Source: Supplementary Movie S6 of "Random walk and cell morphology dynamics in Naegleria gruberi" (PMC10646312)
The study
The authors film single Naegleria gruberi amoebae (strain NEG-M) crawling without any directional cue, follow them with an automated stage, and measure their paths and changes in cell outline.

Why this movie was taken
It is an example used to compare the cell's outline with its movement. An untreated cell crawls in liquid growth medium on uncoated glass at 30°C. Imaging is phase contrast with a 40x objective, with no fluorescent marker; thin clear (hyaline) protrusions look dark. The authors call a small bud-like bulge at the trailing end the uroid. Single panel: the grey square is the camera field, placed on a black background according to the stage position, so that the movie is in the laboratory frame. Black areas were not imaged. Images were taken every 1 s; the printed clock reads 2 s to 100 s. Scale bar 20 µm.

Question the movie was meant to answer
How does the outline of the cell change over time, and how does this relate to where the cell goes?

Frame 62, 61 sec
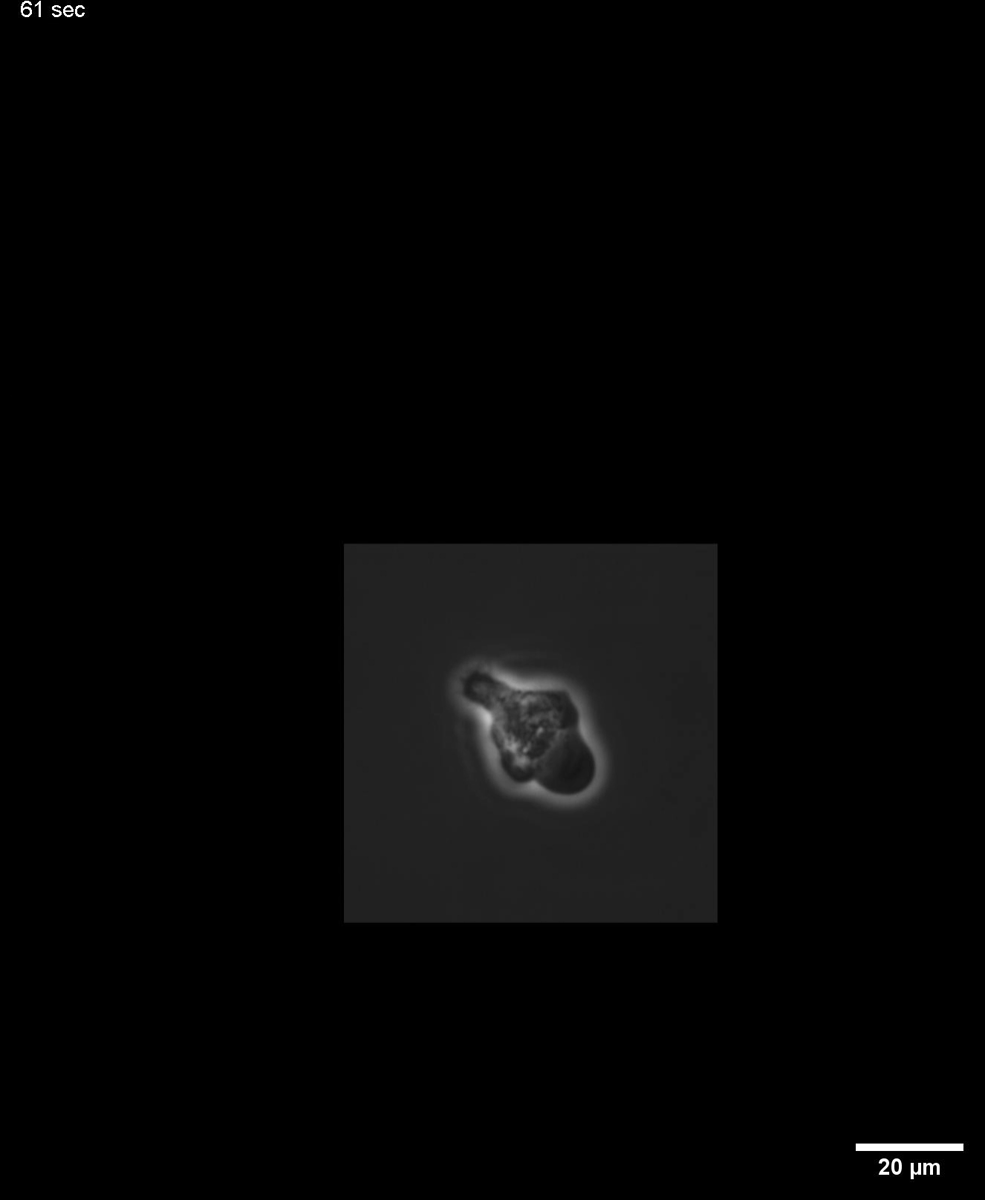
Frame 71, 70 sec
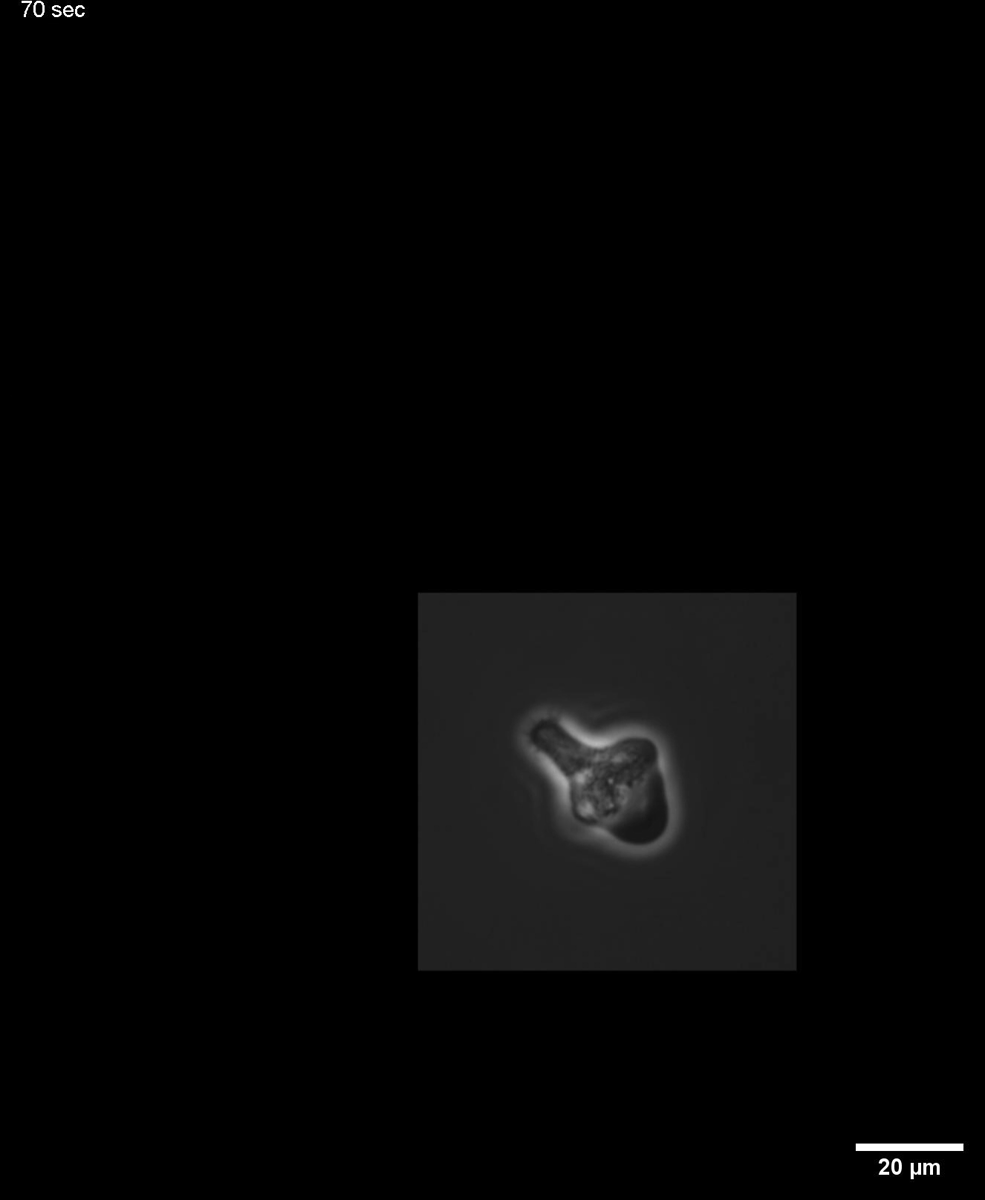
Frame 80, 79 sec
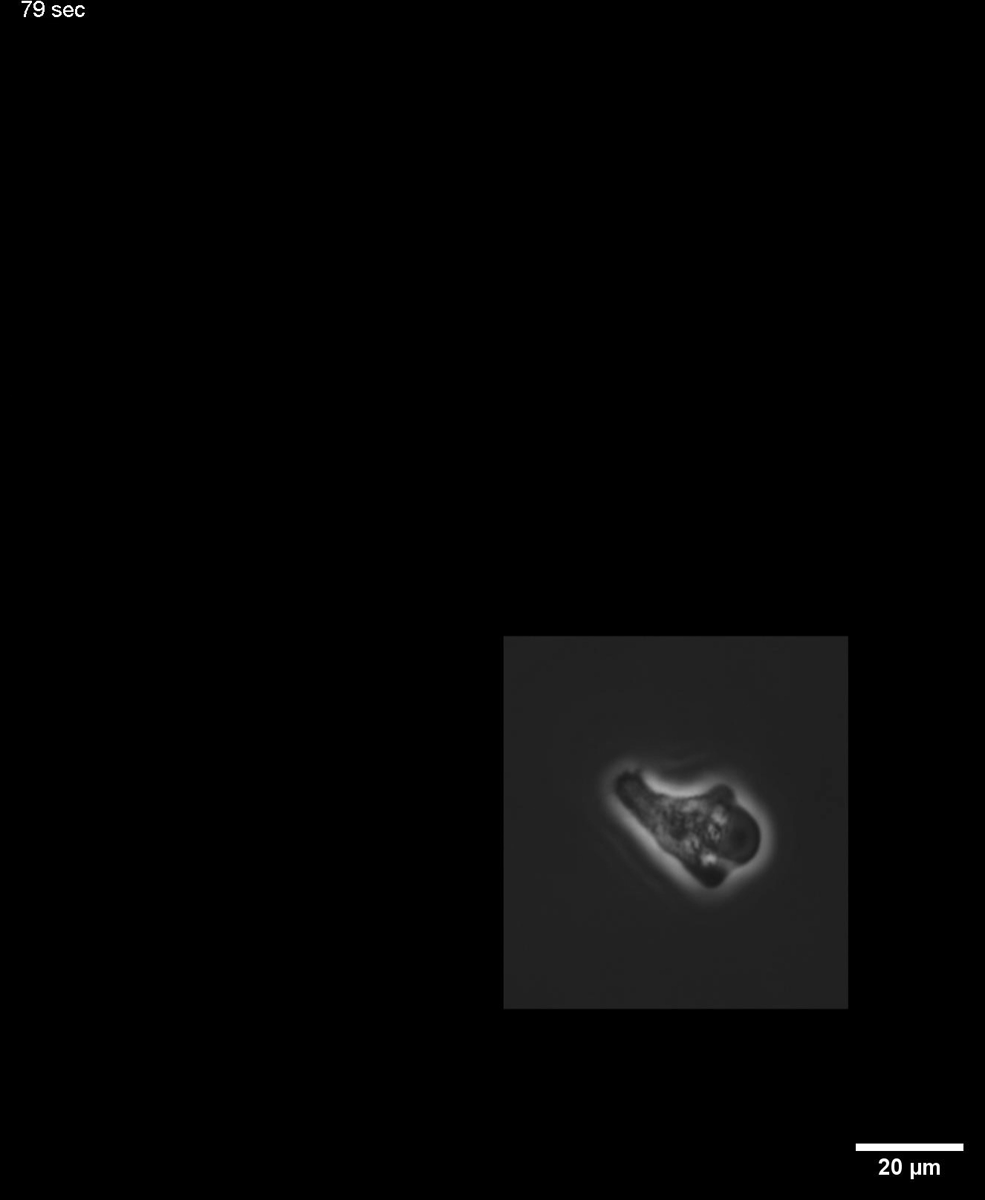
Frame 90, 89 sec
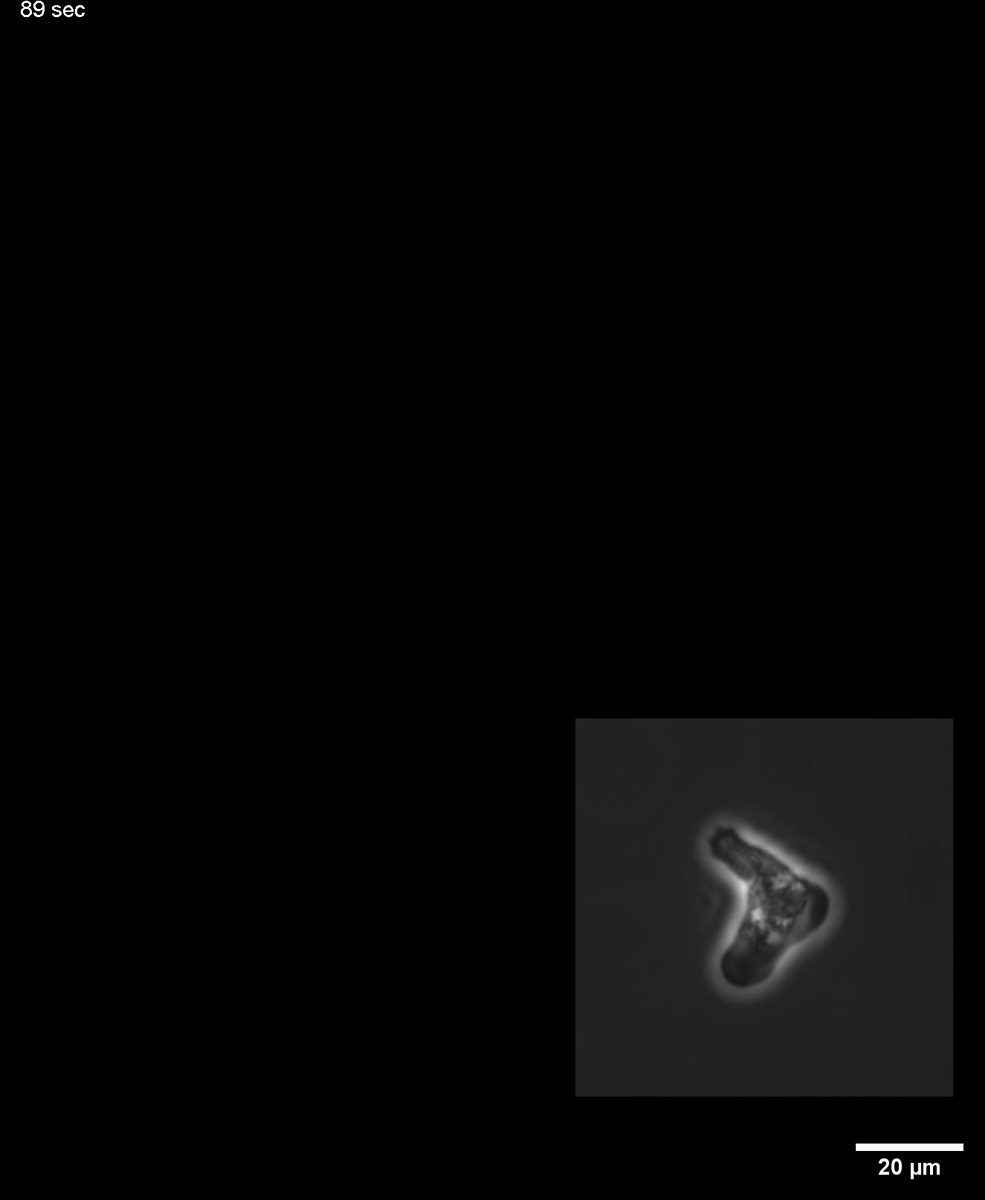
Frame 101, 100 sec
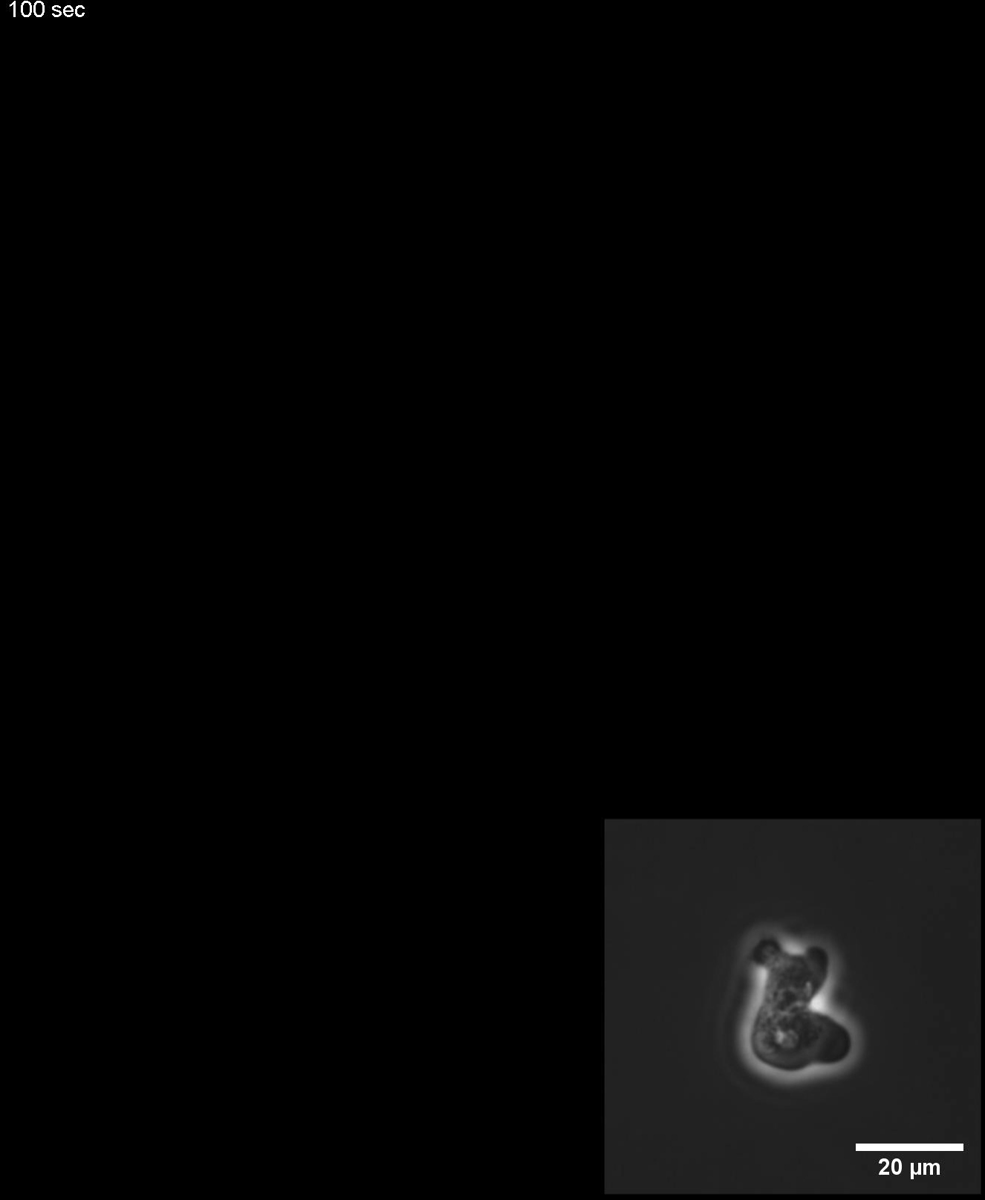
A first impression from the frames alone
A losing front becomes a second tail within about ten seconds. Frames: the clear cap at the bend in frame 90 fills with granules, bulges again by frame 95, and becomes a narrow finger opposite the old tail by frame 98, giving the cell two trailing tips. At frame 101 the two lie close together behind the body. Earlier losing lobes were rounded shoulders absorbed into the body, so this fate is different. Inference: a region that had just been a protrusive front may have switched to rear-like contraction, implying that front and rear states are locally reversible. Passive draining of a lobe held by adhesion would also produce a finger.

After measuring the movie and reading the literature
A failed amoeba front shrinks into a second tail
When this crawling amoeba turned, one bulge that lost the lead stayed in place as the body moved on and became a stubby finger beside the tail, a fate the authors already describe and plot.

An amoeba that crawls by throwing out several bulges has to dispose of those that lose. The first reader saw one losing bulge become a second tail and suggested that a front had switched to a rear-like state. No contact or motor protein was imaged and the event is single, so that cause cannot be tested here.

The second tail is real. From frame 96 the cell has two narrow trailing tips, the old uroid and a clear finger on the outer side of the turn. The finger sharpens from 0.40 to 0.59 rad/µm and the tips approach from 19.7 to 12.4 µm. It is the only lateral bulge in this movie to stay sharp so far back.

The history given for it is partly wrong. The cap of frame 90 fills with granules and fades as a shoulder. A separate bulge appears in frame 93, about 10 µm further forward, and its rear corner becomes the finger. That takes about three seconds, not ten.

Its shrinkage does not settle the cause. The tip is almost still for two seconds (0.1-0.2 µm/s) while the body moves 1.2-1.7 µm/s, then moves at 2.8-3.5 µm/s. The late excess is all sideways: forward, tip and centroid both advance 3.9 µm in the last two seconds. A held lobe that is released and swings in behind the body would do this, as would contraction. Debris in S3 drifts in the laboratory frame, so small absolute speeds are uncertain. The finger stays clear and smooth while the uroid is grey and spiked, so conversion to a uroid is not shown.

Similar fates occur in four of the five other movies. In S1 a losing front stands beside the uroid and withdraws at 2.2-3.1 µm/s, faster than the body at 1.2-1.7. In S4 a lobe merges with the tail, S3 briefly shows two rear corners, and in S5 one end of a dumbbell becomes the uroid. S2 gave no clear case.

The authors state that the uroid is the residue of a retracted pseudopod and that curvature waves run rearward and vanish at or near it (Figures 1A, 2, 5D). Their kymograph of this very cell has a band near 93-100 s that I read as this finger. Figure 6 and Supplementary Figures S4-S5 add nothing on it. In dendritic cells, contraction of losing protrusions has been shown with markers.

I conclude that this is one example of a fate already described in the source paper. A local front-to-rear switch is not excluded, but nothing here favours it.

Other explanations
1. Purely passive: a held lobe drains and is swung behind the body as it leaves: about 35%, nested in the best description. For: stationary tip in frames 96-98; forward progress in 99-101 equal to that of the centroid. Against: 2.4 µm/s sideways in the last 2 s, and in S1 withdrawal faster than the body. Recoil or swing can still explain the first.
2. A distinct local switch of a front to a uroid-like contractile state, as the first reader proposed: about 8%. For: width near that of the uroid; fast last two steps. Against: the tip stays clear, darker and smooth; only two fast steps; no marker.
3. Artefact of segmentation, stage or splicing: under 2% for the finger itself, which is plain in raw frames. For the exact speeds, stage error remains possible.

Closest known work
Nearest: PMC10646312 (source, opened): same organism, behaviour and movie. Left as new: only the note that this persistent cell briefly has two rear tips at the end, with the tip speeds.
PMC7265309 (opened, passages): in dendritic cells losing protrusions are retracted by local RhoA/myosin contraction, and its activator Lfc accumulates in trailing edges and in retracting protrusions; same principle with markers, other cell type.
PMC12139777 (opened, passages): Naegleria Myosin 2 contracts actin networks and has a cortical pool; the passages read do not follow single retracting pseudopods.
PMC13598255 (opened by keyword only; nothing on retraction found).
PMC7725310, PMC7465517, PMC2920832 (abstract openings only): pseudopod start, stop and splitting.

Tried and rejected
Frame 90 cap as the origin of the finger: rejected. First two segmentations failed on some frames; the tip speeds hold under four settings from frame 96, but step 94-95 varies with setting, 0.8-2.7 µm/s. Fate special to this turn: rejected by S1 and S4. My earlier claim that the finger withdraws faster than the body, as evidence against passive draining, is narrowed: along the direction of travel it does not. Debris test of stage registration in S3 showed drift; no debris was seen near the cell in this movie for the same test. Literature searches gave nothing closer than the source. Needed but not possible here: actin and myosin stain, contact imaging, a longer movie.

